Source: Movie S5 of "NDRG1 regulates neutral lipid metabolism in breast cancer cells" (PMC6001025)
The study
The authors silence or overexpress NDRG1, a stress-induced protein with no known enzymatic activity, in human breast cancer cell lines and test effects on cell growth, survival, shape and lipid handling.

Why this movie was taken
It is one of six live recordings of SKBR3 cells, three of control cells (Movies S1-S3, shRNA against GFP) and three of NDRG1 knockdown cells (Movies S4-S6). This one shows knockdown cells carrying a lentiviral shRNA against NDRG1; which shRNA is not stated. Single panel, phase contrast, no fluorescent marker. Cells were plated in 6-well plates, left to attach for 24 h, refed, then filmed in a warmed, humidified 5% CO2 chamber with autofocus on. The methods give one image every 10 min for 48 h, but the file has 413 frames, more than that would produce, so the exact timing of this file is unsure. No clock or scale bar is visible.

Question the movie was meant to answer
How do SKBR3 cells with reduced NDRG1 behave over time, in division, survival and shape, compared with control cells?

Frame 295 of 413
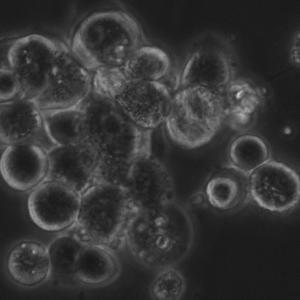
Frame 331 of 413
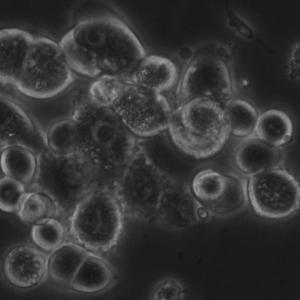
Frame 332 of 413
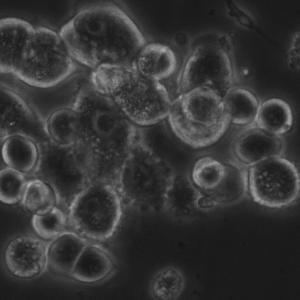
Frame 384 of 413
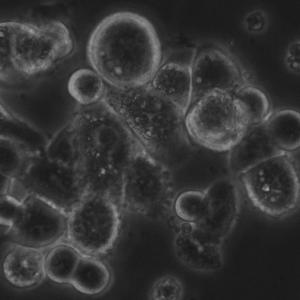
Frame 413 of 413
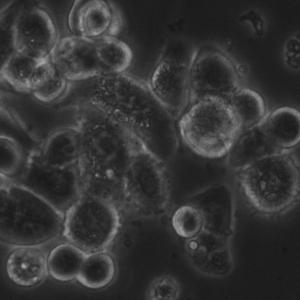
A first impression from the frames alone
Two small bodies from a recent division appear to rejoin into one larger cell that then spreads. Seen: at 330-332 two separate small bodies touch, one coarse and ring-like, one smooth. They join near 337, and at 342 one smooth oval about one and a half times as wide stands there with a small crumpled body at its upper end; by 384-413 the oval is a broad polygon with a sharp border. Established: cytokinesis can regress and leave a binucleate cell. Inference: this could be how the very large cells of this culture arise. The leftover body complicates it: it may be a fragment left out of the merger, another cell, or one daughter merely hidden by a cell sliding over it.

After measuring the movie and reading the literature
Two newborn sister cells merge back into one
In one breast cancer culture with reduced NDRG1, one pair of bodies from a single division stayed pinched apart for about 24 frames, then came to share one smooth outline within two frames and flattened as one cell, most likely a late failure to finish dividing.

What could not be tested comes first. The movie has no membrane, midbody or DNA marker, nuclei could not be counted, and a crude volume balance does not close: the two bodies sum to 28k, the merged oval is 42k and the mother 69k, partly because the upper body is hidden under a bright one. The evidence is one event in one of six movies.

What is seen is clear. At the cluster's left edge a smooth mother elongates at frame 312 and is cleaved by 313 into a blebbing upper body and a smooth lower one. They stay pinched apart until 336. At 337 one peanut-shaped outline runs round both, and at 338 it is a single oval. The neck is about 15 px before, 20 px at 337 and gone at 338; the bright line between the bodies fades from over 100 to 42 grey levels. The oval, about 1240 px2, is 2.2 times the lower body and 0.74 of the mother. No partition reappears in the frames sampled to 413, and it flattens from about 380. Stage jumps coincide but are rigid shifts with sharpness unchanged.

The best explanation, at about 70%, is regression of an unfinished division roughly 3-4 h after cleavage. The crumpled leftover is probably a blebbed body lying on the upper daughter, or the third product of a three-way division; no third furrow is resolved. Binucleation is inferred.

The main evidence against comes from the other movies. In S4 a joined pair smooths into a sausage and becomes two-lobed again, and in control S3 a sister border fades and returns. A vanished border alone does not prove merger. Here the waist also disappears and the shape becomes near-round. No clear second case was found in five other movies, viewed mostly coarsely; one S6 capsule is ambiguous. No rate was measured, so any link to NDRG1 is untested.

The idea that this makes the culture's very large cells is not supported: this one product is smaller than its mother, and large cells exist at frame 1.

The source paper reports fewer divisions and persistent rounding, but no failed division in the passages and Fig. 3. Nearest known is late loss of the neck in poorly attached cells (PMC3741384); spontaneous failure in MCF-7 (PMC6721694) and rejoining in spheroids (PMC5438690) are also described. This is a new example of a known event. Counting reversed divisions per mitosis in labelled control and knockdown cells would decide its meaning.

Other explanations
1. Reversible compaction or overlap of two separate cells, about 17%. For: it occurs here. An S4 pair smooths to a sausage at 314-350 and is two-lobed again by 358-374; a control S3 sister border is hard to see at about 282-340 and clear again by 380-410. Against: those keep an elongated form, a septum or two visible nuclei; here neither waist nor septum is seen, and no return.
2. Lower daughter enlarging or sliding over the upper, about 6%. For: the crude volumes do not balance. Against: the 337 outline includes both lobes; the lower body was stable at 527-602 px2 until then.
3. True fusion after complete separation, about 5%; phase contrast cannot exclude it.
4. Frame jitter, focus or splice, about 2%.
Three-way (tripolar) variant, about 15-20%, counted inside the 70%: two smooth products rejoin and the crumpled third stays out. For: no crumpled body visible beside the mother before cleavage; merged oval about 0.6 of the mother by crude volume. Against: no third furrow resolved at 313-316.
Origin of the very large cells: not supported. The one product is smaller than its own mother (0.74 in area), and large cells are present at frame 1.

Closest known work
Nearest, passages read: PMC3741384. GD25 cells in suspension pause near abscission as joined lobes; on re-attachment most finish dividing, but some lose the constriction and become binucleate (about 19% against 9%). Same: rounded, loosely attached cells, late loss of the neck. Differs: different cell line, deliberate suspension, nuclei counted.
PMC6721694, passages read: spontaneous cytokinesis failure about 0.3% (MGC-803) and 0.4% (MCF-7), raised by heat; bridges between daughters. Same: a breast cancer line, daughters rejoining. Differs: heat, no NDRG1.
PMC5438690, passages read: in spheroids two daughters round back into one cell at about 50-64 min; 24-28% binucleated cells at the surface.
Not opened, abstracts only: PMC4571092, PMC5823655, PMC9957731. Two NDRG1 searches returned no NDRG1 paper.
Left as new: only that one such event, about 24 frames late, is visible in SKBR3 cells with NDRG1 knockdown.

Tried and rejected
Stage jumps, focus and repeated frames as cause: rejected. Nuclear count in the final polygon: only a faint ring, not countable. Upper-body area fit: unreliable; volume balance does not close. Repeats: the S6 capsule (372-412) is not counted, since one half seems to come from the neighbouring sister's later division and a constriction persists at times; the S4 sausage reseparates, so it counts for the compaction rival. No mitosis denominator was counted in any movie.

